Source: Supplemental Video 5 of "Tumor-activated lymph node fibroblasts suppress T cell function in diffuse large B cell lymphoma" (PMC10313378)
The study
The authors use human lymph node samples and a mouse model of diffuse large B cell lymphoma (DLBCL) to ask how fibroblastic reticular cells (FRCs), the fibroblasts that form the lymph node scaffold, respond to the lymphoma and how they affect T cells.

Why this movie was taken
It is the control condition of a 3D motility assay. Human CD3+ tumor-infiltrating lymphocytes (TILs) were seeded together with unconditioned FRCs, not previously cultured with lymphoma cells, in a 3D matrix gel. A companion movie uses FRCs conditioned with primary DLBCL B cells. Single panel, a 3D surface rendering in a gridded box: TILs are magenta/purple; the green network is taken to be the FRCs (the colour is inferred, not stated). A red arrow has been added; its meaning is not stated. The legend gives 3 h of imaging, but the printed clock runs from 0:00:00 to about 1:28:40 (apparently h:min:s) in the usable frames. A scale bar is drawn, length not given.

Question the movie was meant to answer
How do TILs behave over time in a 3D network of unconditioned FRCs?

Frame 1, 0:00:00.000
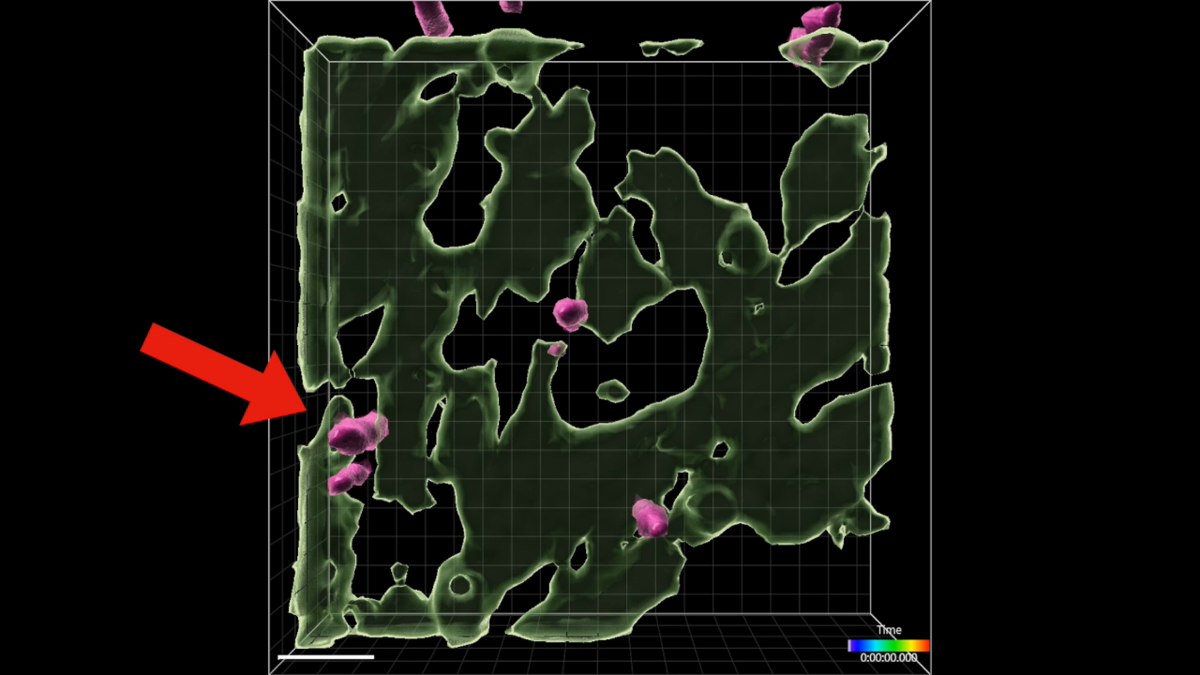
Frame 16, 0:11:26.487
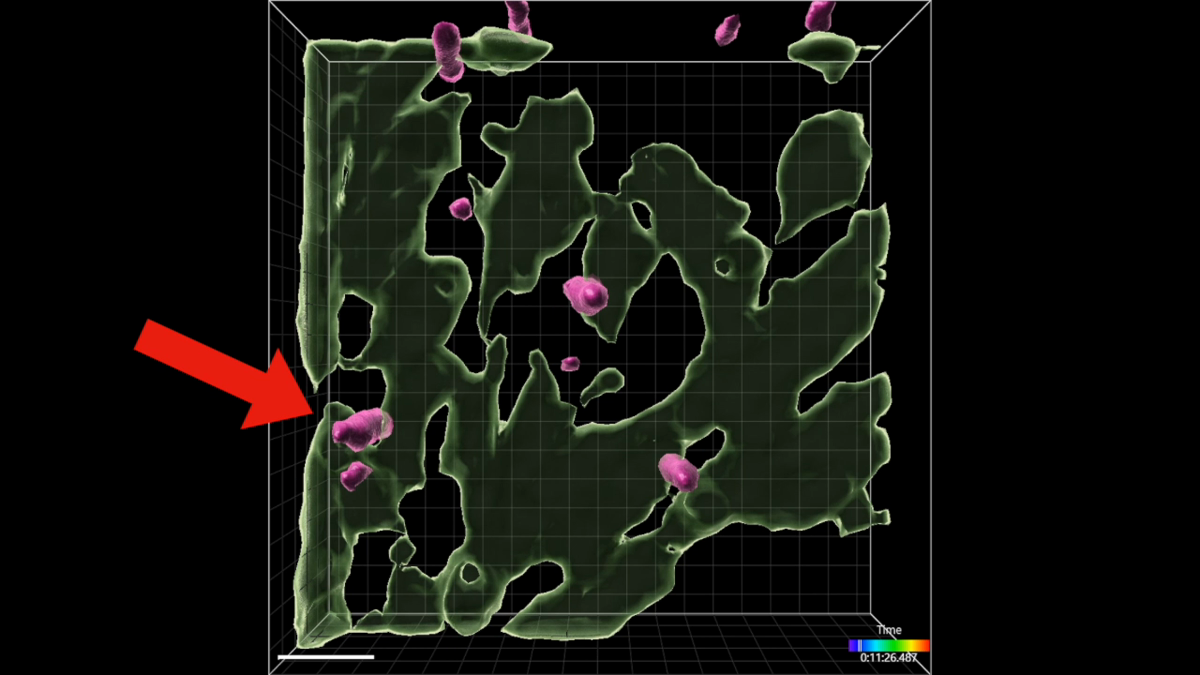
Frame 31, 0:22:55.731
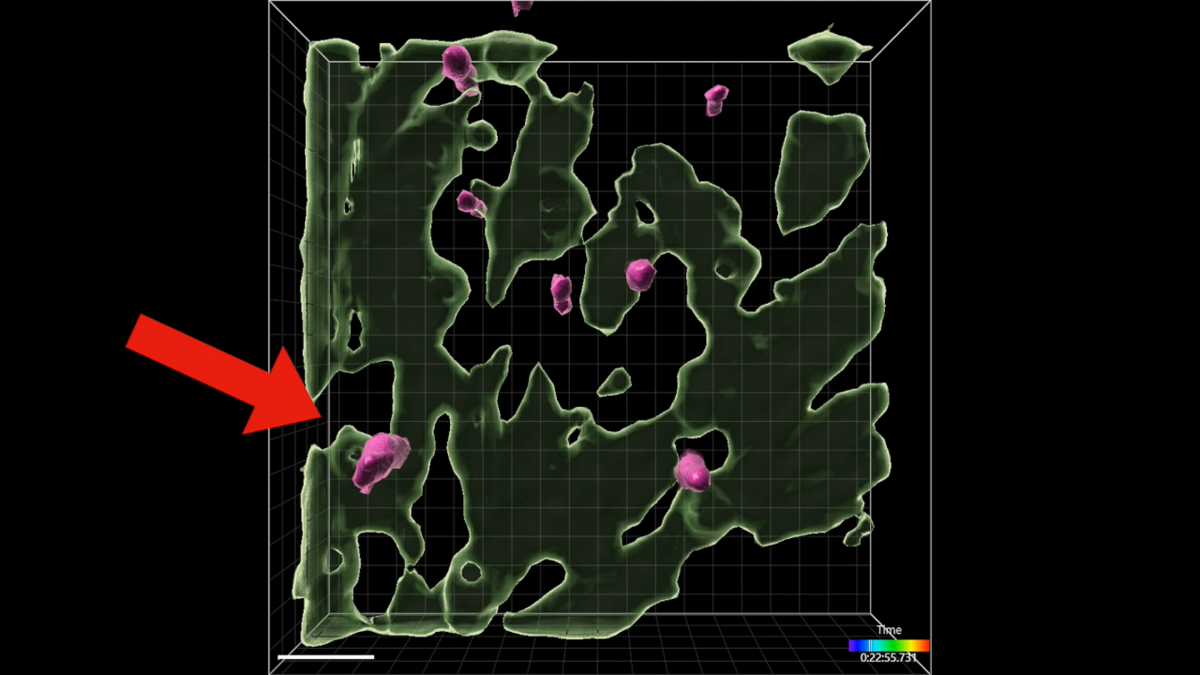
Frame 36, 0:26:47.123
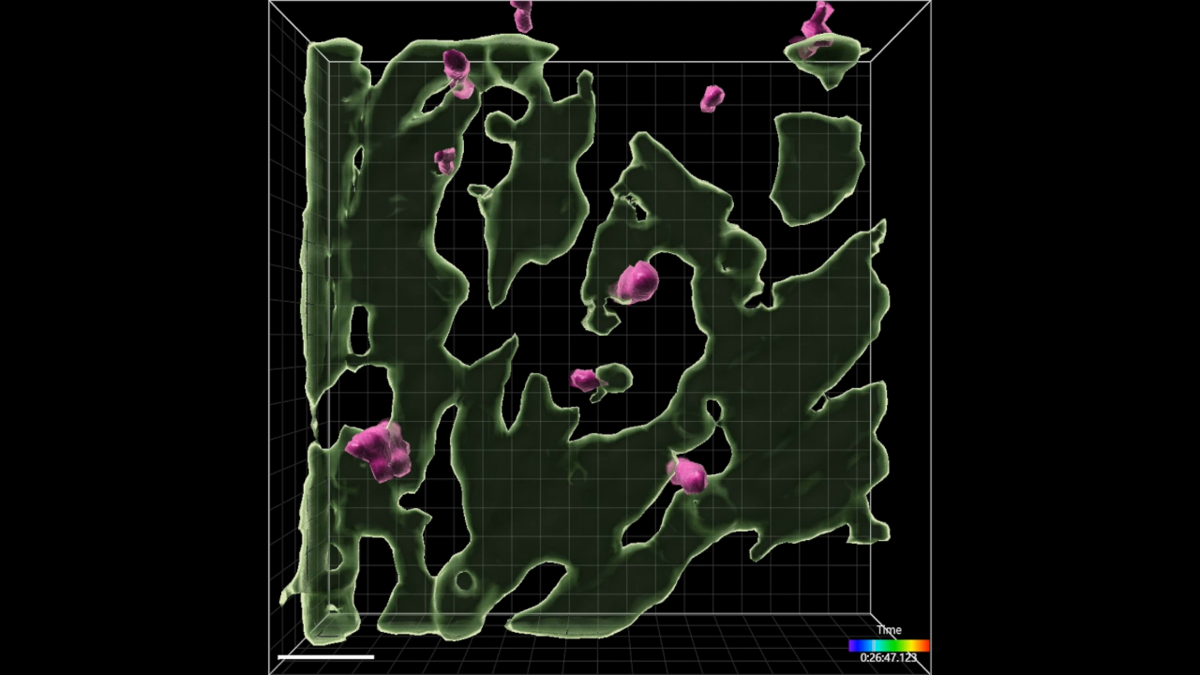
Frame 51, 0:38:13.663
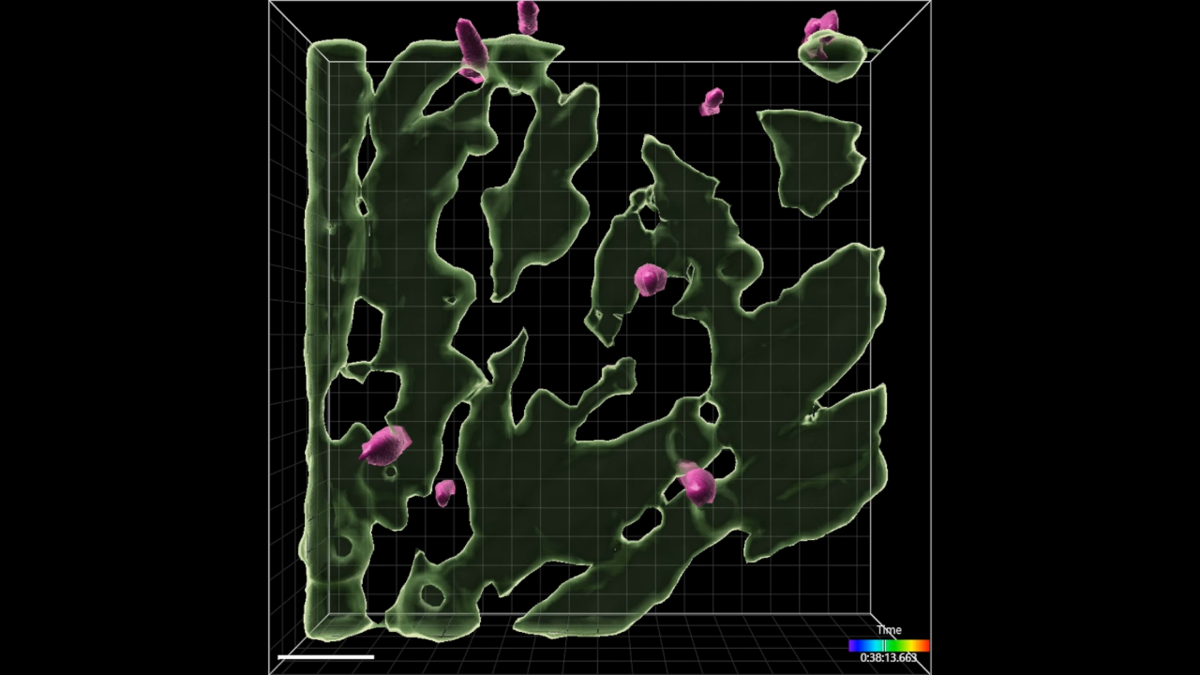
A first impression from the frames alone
Large TIL bodies stay while small ones roam or vanish. Seen: the lower-margin, central and left-margin bodies are large and stay near the same FRC patches for an hour or more. Small bodies change place by one or more body lengths, appear and disappear. Inference: there may be two TIL states, such as enlarged activated or adherent cells and small motile cells. The small bodies could instead be fragments, or cells only partly within the imaged depth.

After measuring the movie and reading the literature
Staying and roaming T cells; size link unproven
In this one gel movie three large rendered T-cell bodies are present at all 24 time points, two of them staying close throughout and one after an early move, while smaller bodies come and go, but one small body also stays for about an hour and the size link rests on three bodies, so two kinds of T cell cannot be claimed.

What the two-state claim needs cannot be had from this movie: raw volumes, nuclei, viability and state markers. What can be tested is whether size and movement go together, and whether that repeats.

The movie has 24 time points about 3.8 minutes apart. Three large bodies are matched at all 24. The lower one is the best case: always 655-1015 px and nearly fixed, with a median step of 5.5 px. The left one also stays. The central one first shifts more than two body widths, then settles after frame 31, and its area ranges from 345 to 1072 px.

Much of what the first reader saw is there. Of 51 small detections, 19 have no match at the next point, against 2 of 74 large. Linked bodies outside the resident areas step a median of 45 px (17 links). Size class is kept in 92 of 104 links, and pooled steps fall with size. These facts speak for the reader.

They do not establish two classes of cell. One small body at upper right drifts as slowly as the large lower one for about an hour. One plausible roaming chain measures 262, 385, 690 and 195 px. The left resident is largest when small neighbours dock on it. The corrected size-step correlation goes from not significant to significant as the permitted link grows, and is absent without the three residents, although that last test is weak because few large bodies remain. The same few bodies supply most links.

It did not repeat in any of the three movies opened. Movie 6 shares the stage jitter and clock but has no body below 832 px in 60 detections, and its size-step trend has the opposite sign; full-size bodies there still appear at single time points. Its FRCs were conditioned, so it is not a clean control. In monolayer Movie 1 a rough measurement shows no trend; Movie 2 was judged by eye.

My reading is ordinary motility heterogeneity. I suspect thresholding, limited depth and slow sampling make moving cells look small and hard to follow, but this is inference. Debris and dying stayers remain possible.

The paper plots a wide spread of TIL speeds and relates speed to shape (Fig 7); neither it nor Supplemental Fig 6 divides cells by size. Switching between confined and straight T-cell migration is known, most closely in PMC5647329. What remains as new is an untested hint from three bodies.

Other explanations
1) Two TIL states (large adherent/activated, small motile), about 10%. For: lower body CV 0.12; 92 of 104 linked detections keep their size class; step falls with size in pooled data. Against: one small resident; three large bodies only; no link in 3 movies opened; no marker. Not testable here.

2) Small bodies are mainly debris or cell fragments, about 10%. For: detections of 44-150 px beside 700 px bodies; irregular, split shapes. Against: several keep 250-450 px and apparently move several body widths. Not testable without nuclei.

3) Large residents are clusters or dying cells, about 5% as the main explanation. For: the left body includes neighbours when largest; in Movie 1 one phase-dark, dead-looking cell barely moves (template match mostly above 0.9). Against: the lower body looks single. Viability not stained.

4) Whole-field drift as main cause: rejected. Jitter is up to 8 px per step (cumulative at most 8 px in y, 5.4 px in x), against a 45 px median for roaming bodies. It does inflate resident steps (lower 9.5 px before correction, 5.5 px after).

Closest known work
Nearest opened: PMC5647329: lung effector T cells switch between confined and straight migration, with a small fast subpopulation. Same: mixture of staying and moving T cells. Differs: mouse lung tissue, no size link in the passages read.
PMC10313378 (source, opened): same experiment; speed spread and shape-speed link, no size classes.
PMC10672806 (opened): confined and stop-and-go T cells in several tissues; no size link in passages read.
PMC4600956 (opened): human tumour-stroma CD8 T cells mostly slow with rare movers; carcinoma slices, no size-motility link in passages read.
PMC4431811 (opened): dyes alter T-cell speed; per-cell versus per-step statistics matter.
PMC4755752, PMC4865483 (abstracts only): FRCs support T-cell motility.
Left as new: only an untested hint that rendered size and residence on FRCs go together, resting on three bodies. No paper found on it in these searches.

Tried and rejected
Drift as the main cause (measured, too small). Size-step correlation as proof (depends on link limit and on three residents). Rendering artefact as the verdict: withdrawn as a headline, since its cause was not tested. First tracking script failed on a library argument and was rerun. No micrometre speeds claimed: scale bar length is not given. The colour mask can split bodies seen through the green surface, so small areas are uncertain. Movie 1 segmentation is rough (halos, crowded cells, nearest-neighbour links); it detects movement (steps 3-36 px, 10-90%) but is weak evidence on size.

